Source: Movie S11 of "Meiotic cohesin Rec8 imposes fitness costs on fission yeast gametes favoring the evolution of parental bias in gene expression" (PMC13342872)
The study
The authors ask whether the two look-alike gamete types of fission yeast, P and M, contribute differently to the zygote, and how making meiotic proteins during mating bears on gametes and zygotes. They combine live imaging, genetics and evolutionary modelling. One protein they follow is Rec8, a subunit of the meiotic cohesin complex.

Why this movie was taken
It follows haploid gametes whose mating was interrupted. Homothallic cells (one strain producing both mating types) carry endogenous rec8 tagged with sfGFP. They were induced to mate, then returned to growth conditions at the start of imaging. Two fields are shown side by side. Rec8-sfGFP (green) is shown only at the first timepoint; brightfield (gray) is shown for all timepoints. Faint green dots and strings in cells are background, most likely mitochondria. Yellow dashed lines mark cells to follow. The printed clock (hr:min) runs from 00:00 to 12:30, counted from the start of the timelapse; the frame interval is not stated. Scale bar 2 µm.

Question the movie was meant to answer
What happens to unfused gametes, with or without Rec8-sfGFP signal, after they are returned to growth conditions?

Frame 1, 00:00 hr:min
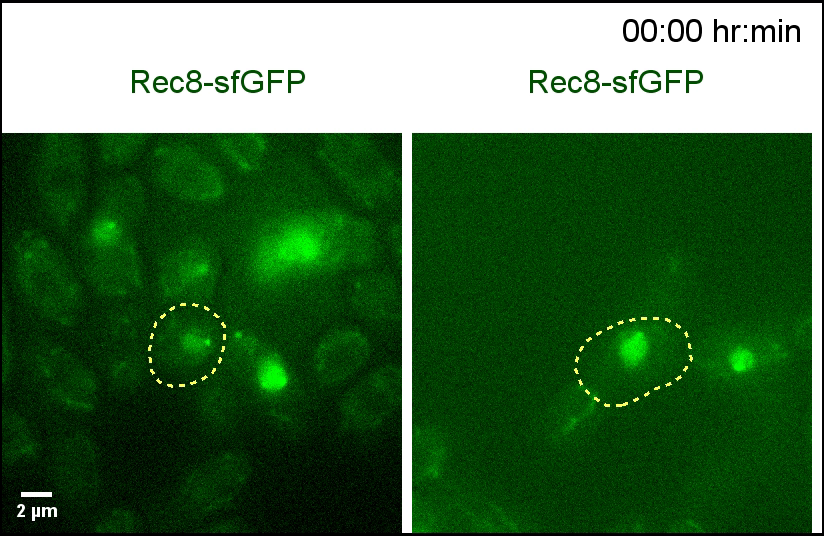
Fission yeast gametes are haploid cells, P or M, that normally leave the mitotic cycle when nitrogen runs out, exchange pheromones and fuse. In the zygote, factors from both partners combine to inactivate the kinase Pat1, freeing Mei2 to drive meiosis. Rec8 replaces much of the mitotic cohesin subunit Rad21 and holds sister chromatids together through meiosis I; growing cells normally suppress it, partly by destroying its mRNA. The experiment restores growth conditions before these gametes have fused, asking whether a haploid cell that has already made Rec8 can still return to mitotic proliferation or is harmed or committed by it.

At this starting point, some cells already hold Rec8-sfGFP, concentrated in a compact, nucleus-sized region as expected for a chromatin-bound protein. Levels differ widely: the outlined gamete in the left field has a weak haze with a small brighter spot at its edge, possibly clustered centromeres, while the one in the right field has a strong nuclear signal. Many neighbours show only the faint dots and strings of background. Both outlined cells are short and stout, roughly 5 and 7 µm long, consistent with starvation arrest. No marker here distinguishes P from M, and fluorescence alone cannot confirm that each signal-bearing neighbour is unfused.

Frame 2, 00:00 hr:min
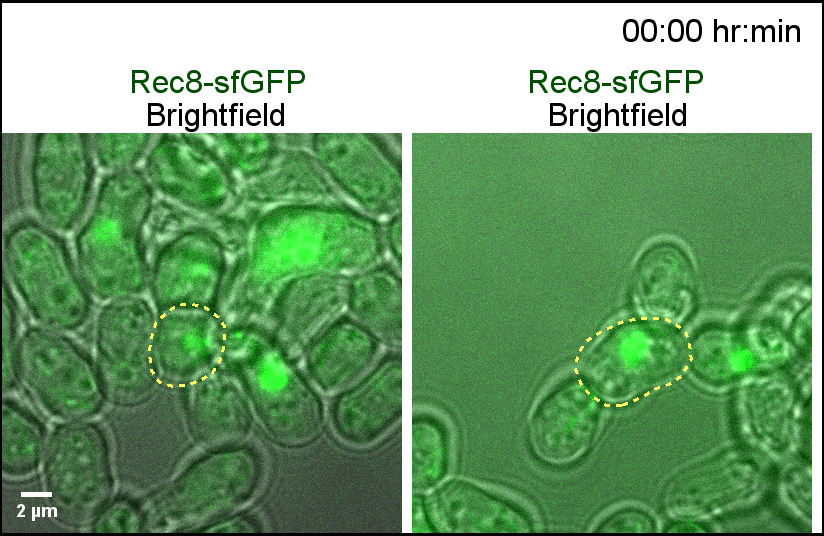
No biological time has passed; the clock still reads 00:00, and brightfield now shows the cell bodies around the Rec8-sfGFP signal. Both outlined gametes appear to be separate walled cells, each with one Rec8 focus or patch and no spores. That fits haploid cells that have made a meiotic cohesin subunit without fusing, although one image cannot exclude a small fusion pore.

Contact alone does not predict Rec8: the strongly labelled outlined cell touches several neighbours, but two of these, at its upper side and one end, lack a nuclear signal. Such uneven expression could reflect mating type, pheromone exposure or how far each cell had progressed in mating. Beside the weakly labelled outlined gamete, a bright neighbour tapers toward it, possibly a mating projection. The large, irregular cell with diffuse signal may be a zygote or an unhealthy cell, so it is a poor guide to gamete fate. Regrowth cannot yet be judged.

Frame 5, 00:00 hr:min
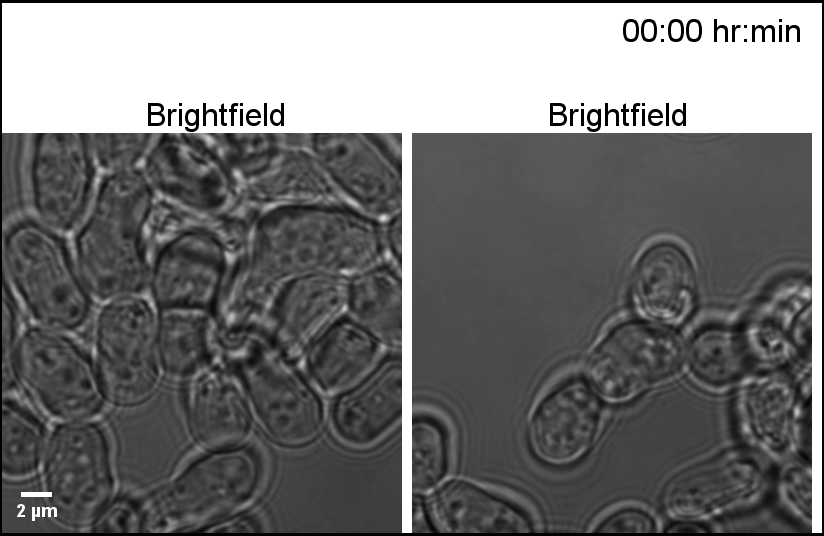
The gametes have had no time to respond, as the clock still reads 00:00. The Rec8-sfGFP channel has simply been switched off, so its disappearance does not mean that cells have degraded the protein. From here growth, shape and division must report each cell's fate, and Rec8 turnover cannot be followed.

Without the overlay, the weakly labelled outlined gamete meets the cell above it across a straight, complete-looking wall. They may be sisters from a final division during starvation, which in fission yeast typically yields short cells, though a flattened contact between unrelated cells would look similar. The narrow, curled end of its brightly labelled neighbour reaches the gamete's side, which modestly supports a mating projection, but fusion there cannot be ruled out. The strongly labelled outlined gamete is intact and granular, probably with vacuoles and storage droplets common in starved cells. Neither gamete has a visible septum or spores, giving a baseline for regrowth.

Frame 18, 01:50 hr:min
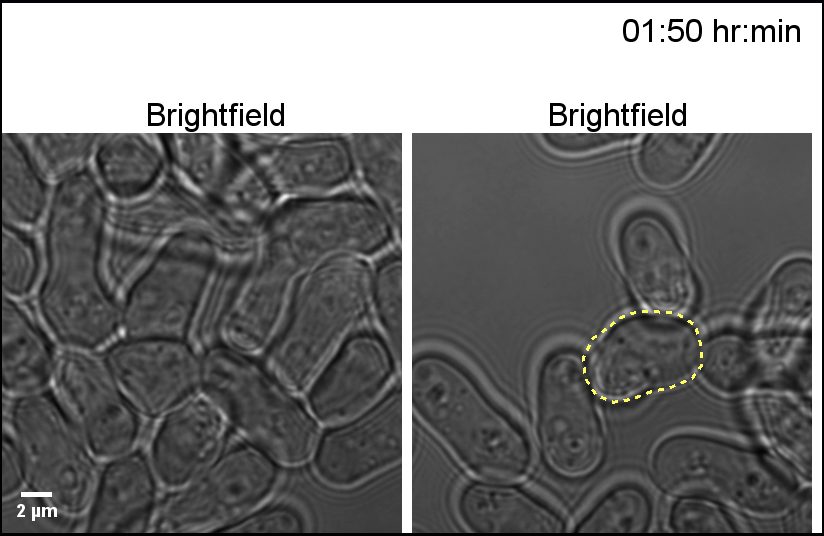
Return to growth conditions is drawing these gametes out of starvation arrest, and having made Rec8 has not blocked this first step. The strongly labelled gamete enlarges modestly and loses much of its coarse granularity, while two neighbours touching it elongate into rods more clearly. In other work, restored nutrients reactivate TORC1 and biosynthesis; mobilised storage droplets and remodelled vacuoles probably smooth the cytoplasm here, though focus may contribute. The neighbours' lengthening implies renewed polarised growth. The outlined gamete stays stout, so its polarity may be recovering more slowly or be constrained by contacts.

The weakly labelled gamete expands from about 4 to 5.5 µm across, becoming angular where crowded neighbours press on it. Its wall with the cell above bows but persists, supporting separate cells. The curled end beside it is lost from view between 00:40 and 01:00, leaving blunt contact and no visible fusion. Neither outlined gamete shows a septum or spores, so growth has resumed but division remains untested.

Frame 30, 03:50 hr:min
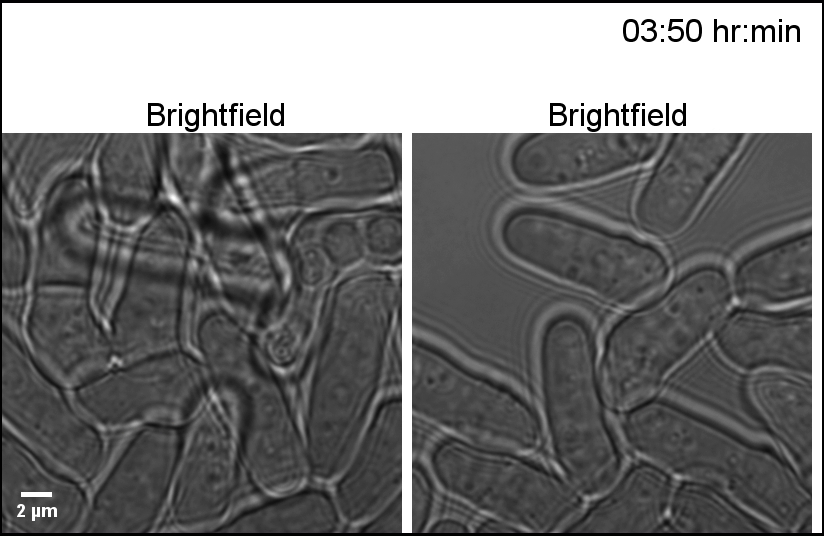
The gametes have moved from swelling into sustained polarised growth, so having made Rec8 does not stop a haploid cell from rebuilding a rod. The strongly labelled gamete, slower than its neighbours at first, lengthens from about 8 to 11-12 µm while staying roughly 5 µm wide. The weakly labelled gamete also extends, to about 9 µm, sideways between its neighbours. Renewed TORC1 activity and actin cables delivering wall synthases to the tips probably drive this. Neither shows a septum; in fission yeast, entry into mitosis normally waits for sufficient size.

Division has begun nearby: a straight septum crosses the cell diagonally above the weakly labelled gamete by 03:30 and persists. That cell looks continuous, beneath a cleft, with the one directly above the gamete, and both parts held nuclear Rec8 at 00:00. They may be a fused pair dividing instead of entering meiosis, or closely pressed cells whose wall is out of focus.

The large, irregular cell that began with strong diffuse Rec8 now contains several rounded, spore-like bodies, first clear around 03:30. It was therefore probably a zygote already in meiosis, which finished sporulating despite restored nutrients. Commitment may therefore follow fusion rather than Rec8 production alone.

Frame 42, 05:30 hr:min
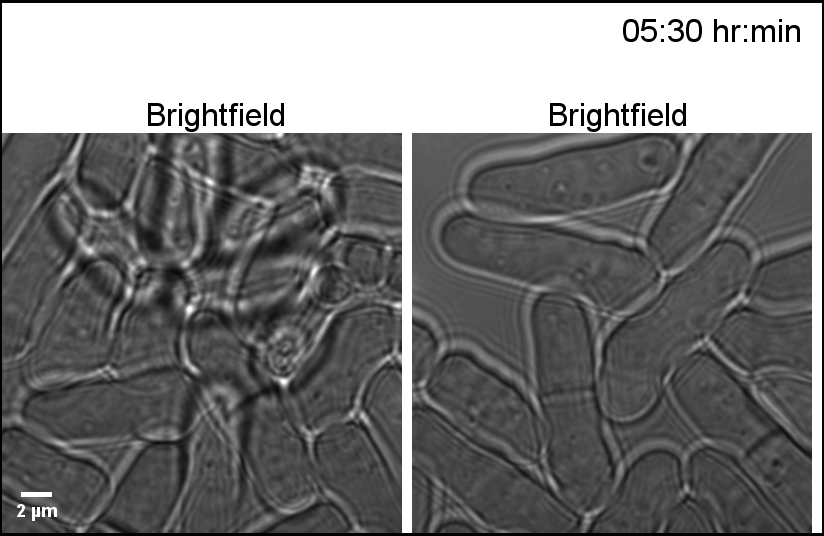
The gametes keep growing as polarised rods and are approaching the size at which fission yeast usually divides, but neither shows a septum yet. The strongly labelled gamete extends from about 12 to 14-15 µm with a rounded tip pushing into space between neighbours. The weakly labelled one lengthens from about 9 to 11-12 µm, mostly away from its blunt-contact neighbour. In other work, haploid cells enter mitosis near 14 µm, when Cdr2 and Cdc25 accumulation overcomes Wee1 inhibition of Cdk1, so the delay probably reflects starting small rather than a Rec8-imposed block.

Neighbours get there first, with and without Rec8. The brightly labelled cell in blunt contact with the weakly labelled gamete, which had a strong nuclear signal at 00:00, lays a septum across itself by 05:20. A slender cell beside the strongly labelled gamete, which showed only background strings at 00:00, lays down a straight transverse septum by 05:30. A rod near the upper edge of the other field is septated by about 04:00. High initial Rec8 thus did not prevent septation in at least one apparently unfused neighbour.

The spore-like bodies remain rounded without outgrowth, as expected for meiotic products that have not germinated.

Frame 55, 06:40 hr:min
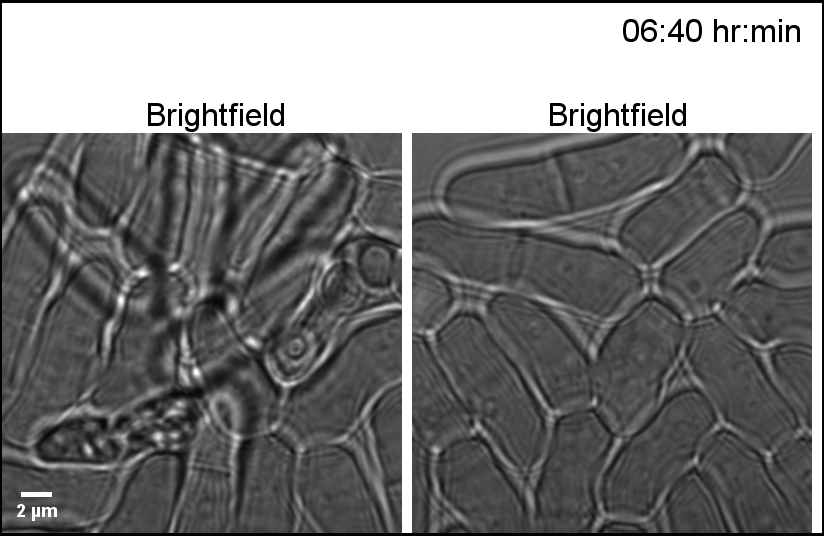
Both followed gametes have returned to mitotic division, but with opposite outcomes. The strongly labelled gamete lays a septum across its middle, faint at 05:40 and clear by 05:50. The outlines at 06:00 and 06:20 mark only its lower daughter, about 8-9 µm long, and both daughters look intact at 06:40. High initial Rec8 therefore did not prevent this haploid cell from completing a division, and its earlier delay fits time needed to reach division size.

The weakly labelled gamete reaches about 13 µm and shows a faint transverse septum at 06:20. By 06:30 it has shrunk and become coarsely granular, consistent with abrupt lysis and loss of turgor. Both compartments collapse together, perhaps because the septum was incomplete or the wall failed during early separation. Chromosome missegregation, crowding, or a wall thinned at an earlier mating contact are other possibilities. Its strongly labelled neighbour, septated at 05:20, separates by 05:50 and its daughters stay intact. The weaker-signalling cell died, so these cells offer no support for simple dose-dependent Rec8 toxicity.

Several other neighbours also septate, including the uppermost rod by 06:40, showing that proliferation is now widespread.

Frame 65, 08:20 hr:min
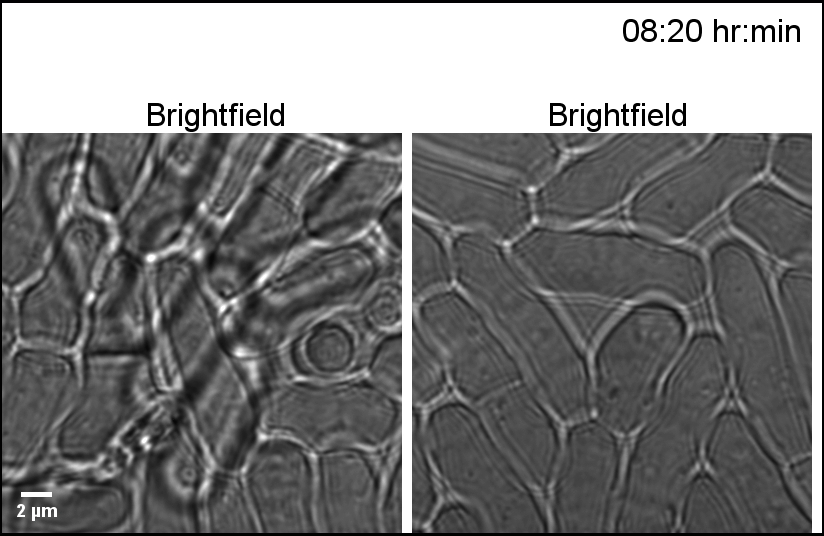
Proliferation is now spreading through both fields, while the weakly labelled gamete is confirmed dead. Its granular remains flatten from about 07:00 and shrink to a small wedge by 08:20, showing no recovery. Without turgor, its wall probably cannot resist the growing cells around it, which press into the space. This fits lysis, but does not reveal the cause.

Neighbours there add straight septa in succession: one rod by 07:00, another by 07:50 and a third by 08:00. In the other field, the uppermost septated rod cleaves by 07:10 and its new ends round up. In fission yeast, glucanases dissolve the primary septum and turgor bulges the new ends. The outlined daughter of the strongly labelled gamete can be followed in place: it stays smooth and unseptated, scarcely longer than 9-10 µm two hours after its 06:20 outline. Its upper rim darkens from about 07:40, probably as that end tilts out of the layer, so some growth may be hidden. An oblique rod nearby shows a new faint septum by 08:20.

The spore-like bodies stay round; their changing rings probably reflect focus, and no germ tube emerges.

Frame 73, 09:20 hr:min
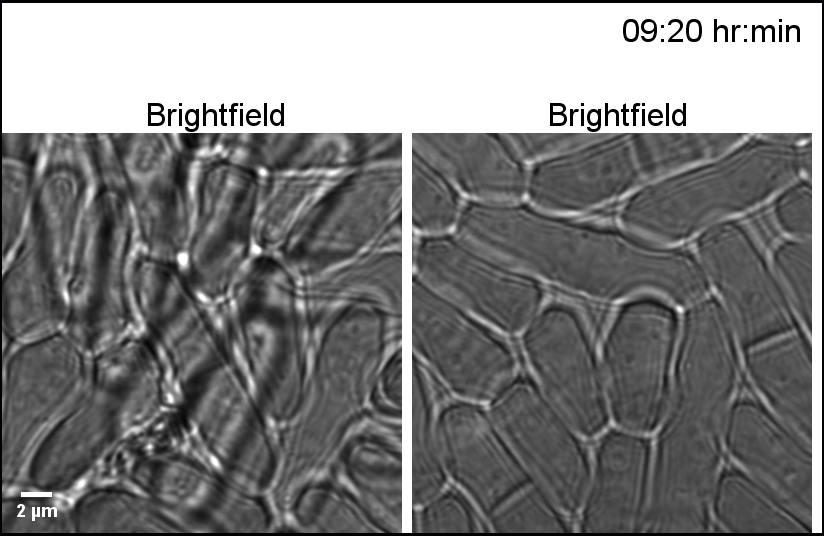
The strongly Rec8-labelled gamete's first daughter is alive but has stopped keeping pace with its neighbours. The 09:00 outline returns to the same cell marked at 06:00 and 06:20: it has stayed in place between the same neighbours, and no septum or separation has crossed it. Three hours after its birth it is still only about 9-10 µm long. Its lower end wall becomes more distinct between 08:30 and 08:50, but as the surrounding cells shift, not by a division. Slow growth could be a lasting cost of the meiotic proteins it inherited, but tilting or compression would also shorten its profile.

Neighbours under similar crowding do cycle. The upper daughter of the slender neighbour, which lacked nuclear Rec8 and septated at 05:30, gains its own septum by 09:00 and splits by 09:20, a cycle of roughly 3.5 hours. The oblique rod's septum sharpens at 08:30 and cleaves by 08:50, and further septa appear by 09:10.

In the other field, an upper rod septates by 08:30 and separates by 09:00, while the lysed gamete remains granular. Expanding neighbours appear to push the ungerminated spore-like bodies aside.

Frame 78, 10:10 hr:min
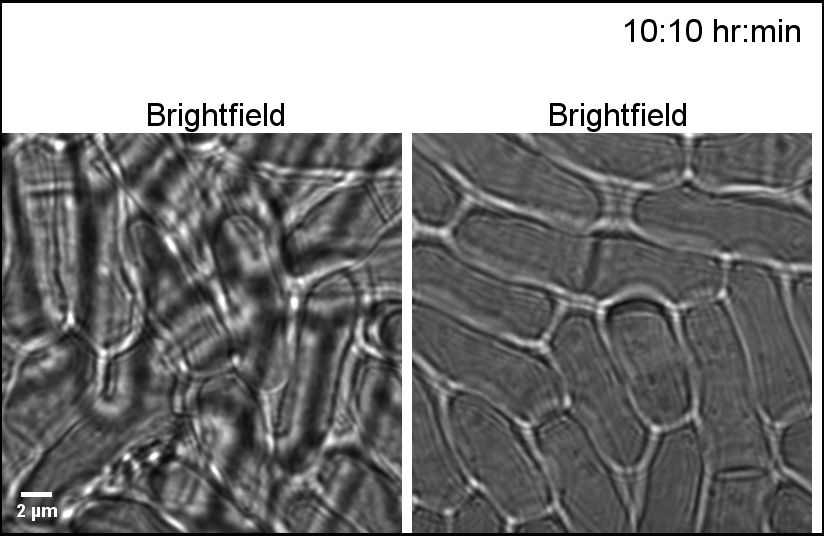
The population has settled into repeated mitotic cycles, with growth, septation and cleavage overlapping in neighbouring cells. In the strongly labelled field, an upper rod's septum sharpens by 09:30 and is cleaved by 09:40, its new ends rounding apart as nearby cells shift abruptly, as expected when turgor bulges freshly separated walls. The tall rod beside the outlined daughter then lays down a septum by 09:50, and a horizontal rod about 17 µm long does so by 10:10. Between them, the outlined daughter remains smooth, about 9 µm long and unseptated, now more than four hours after its birth. Its sister, which can be followed to the upper edge of the sheet, lengthens to at least 11 µm but also shows no septum in the part still in view.

In the weakly labelled field, growth is outrunning space: rods slide past one another and their edges overlap, probably because the crowded layer is buckling and stacking, which also blurs the optics. Division continues there, with a transverse septum clear in an outer rod by 10:00. The lysed gamete remains a granular wedge, and the spore-like body still in view shows no outgrowth.

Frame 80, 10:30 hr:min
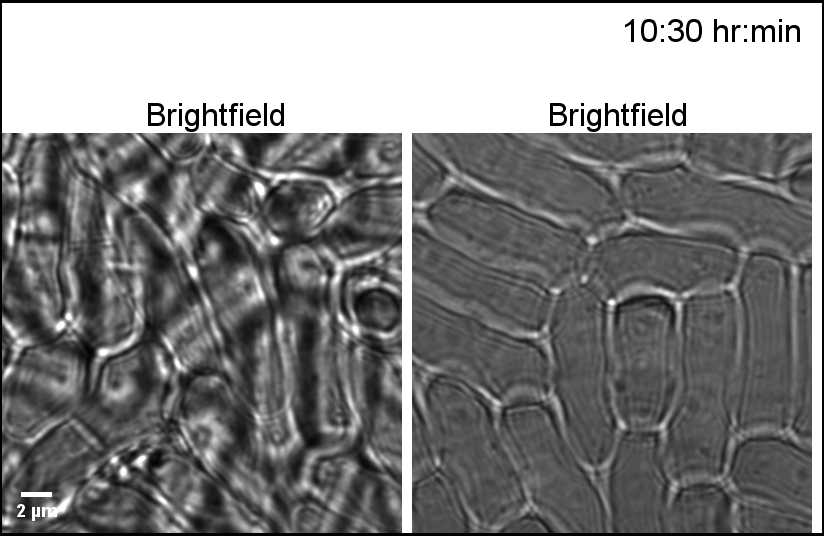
Cytokinesis is reaching completion in the strongly labelled field, where neighbouring cells continue to divide normally. The tall rod that gained a septum by 09:50 has cleaved by 10:20. The horizontal rod's septum darkens at 10:20 and splits by 10:30, leaving rounded new ends with a notch between them. These cells therefore pass from visible septum to separation in roughly 20–30 minutes, consistent with prompt glucanase digestion and turgor-driven end bulging. Released daughters and continuing growth probably push the sheet into tighter packing: a gap between two rod ends above them closes to a single contact by 10:20. The outlined daughter of the Rec8-rich gamete, directly between these two dividing rods, stays intact but still undivided and no longer than about 10 µm.

In the weakly labelled field, rods shift and overlap further, and a short, rounded profile appears near the upper edge by 10:20, probably a cell tilting or sliding out of the layer. A transverse line inside one rod at 10:30 could be a new septum or an overlapping wall. The lysed gamete remains a granular wedge, with no recovery.

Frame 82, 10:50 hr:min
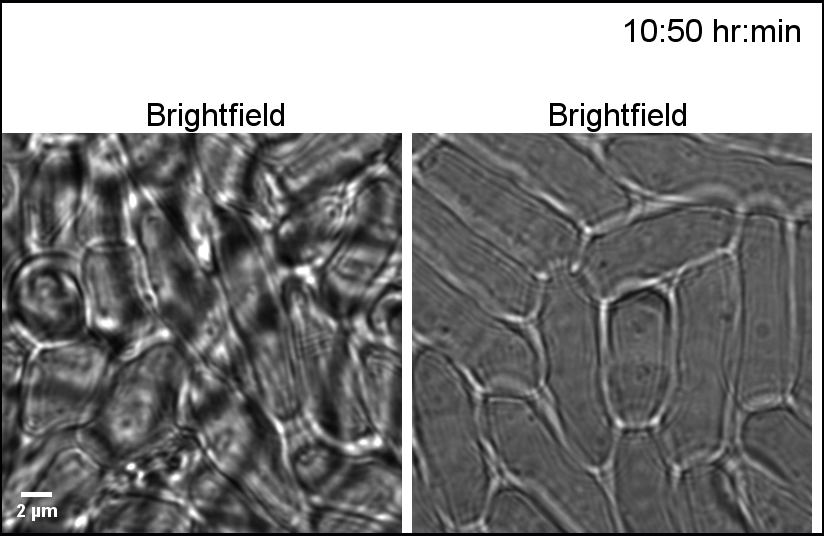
Cells in the weakly labelled field complete divisions and, for lack of space, tip out of the layer. The transverse line I could not classify at 10:30 now looks like a real septum: a crisp line crosses that rod at 10:40, and by 10:50 a shortened compartment with a distinct squared end occupies its place. The rod next to it also carries a dark transverse line at 10:40. Ten minutes later a round profile about 4-5 µm across, roughly one cell width, sits where its lower half lay. That is probably a daughter swung upright and seen end-on, as sudden septum cleavage releases force between tightly packed, turgid cells, though a neighbour sliding in would look similar. The lysed gamete remains a granular wedge squeezed between living cells.

In the strongly labelled field, no clear new septum appears. The recently separated daughters pivot and settle against their neighbours, with continued growth probably shifting the sheet. All visible cells stay smooth and intact, so no further lysis occurs there. The outlined daughter of the Rec8-rich gamete survives without dividing, five hours after its birth; a darker lower third in it looks more like an overlapping neighbour than a septum.

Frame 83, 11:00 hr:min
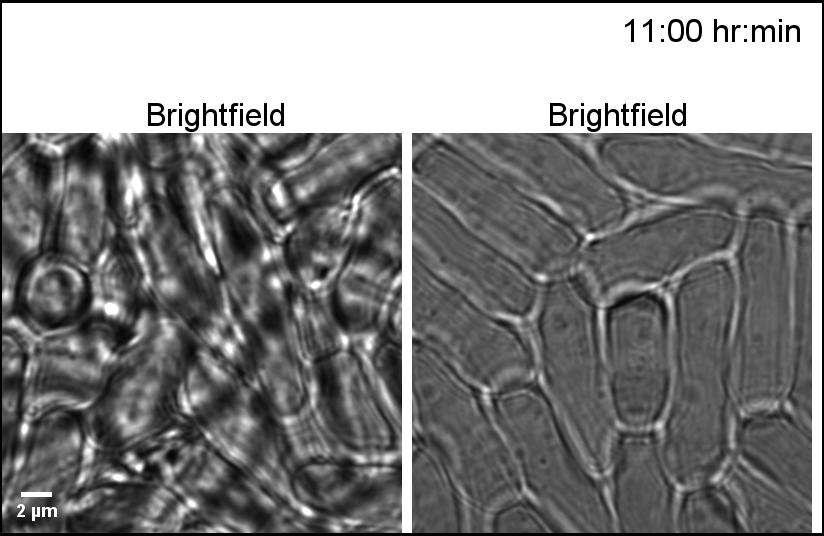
The crowded cells in the weakly labelled field keep being forced out of their layer, as growth and division continue without free space. The upright-looking profile at the left persists and sharpens into a clean ring between 4 and 5 µm across, close to a rod's width. That supports a daughter seen end-on. The short, square-ended compartment beside it loses its outline within ten minutes, leaving blurred, ring-like contrast, so it has probably tilted or slipped under a neighbour; nothing here resembles the granular collapse of the lysed gamete. Toward the other side, a sharp line now crosses a rod-like profile, possibly a septum but equally two abutting ends brought into focus.

In the strongly labelled field, cells remain smooth and flat. One tall rod's lower end advances by 1–2 µm, too far for tip growth alone in ten minutes, so sliding probably contributes. Rod ends above settle into closer contact, and no new septum is clear. The dead gamete's debris shows no recovery.

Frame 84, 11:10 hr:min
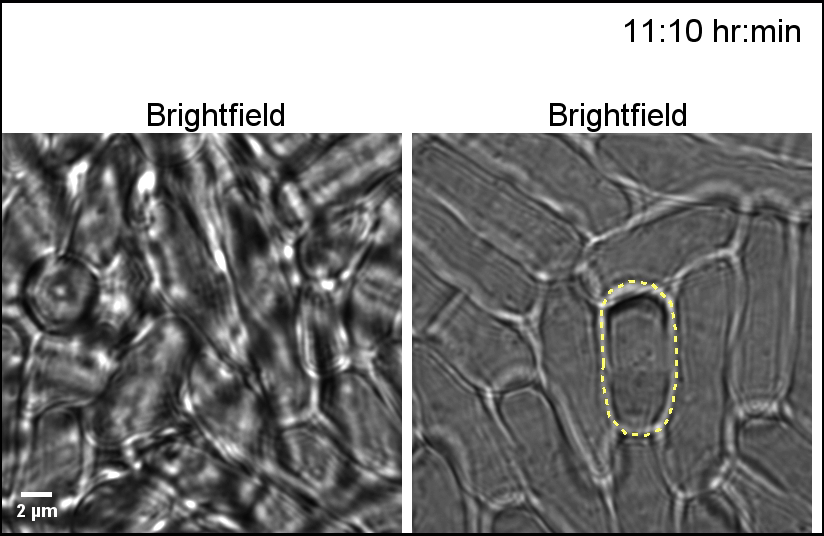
The strongly Rec8-labelled gamete still has a living daughter 11 hours after growth conditions returned, but not a proliferating one. The new outline marks the same smooth, intact cell outlined at 06:00 and 09:00, now about 10 µm long. In the more than five hours since it was born it has not septated, while the rods on either side of it have divided. Its thick, dark upper rim probably means that end tilts out of the layer, so part of its length may be hidden. A stall caused by inherited meiotic proteins, damage from the first division, or compression would all fit; nothing here separates them.

A thin, straight line now crosses an oblique rod on the far left of that field, absent at 11:00, probably a new septum roughly 6 µm from the rod's end. Division therefore continues despite crowding.

In the weakly labelled field, the rod-like profile with the uncertain line now has a distinct rounded end there. This favours a cleaved septum bulging under turgor, although sliding ends remain possible. The upright-looking cell persists, and the lysed gamete shows no recovery.

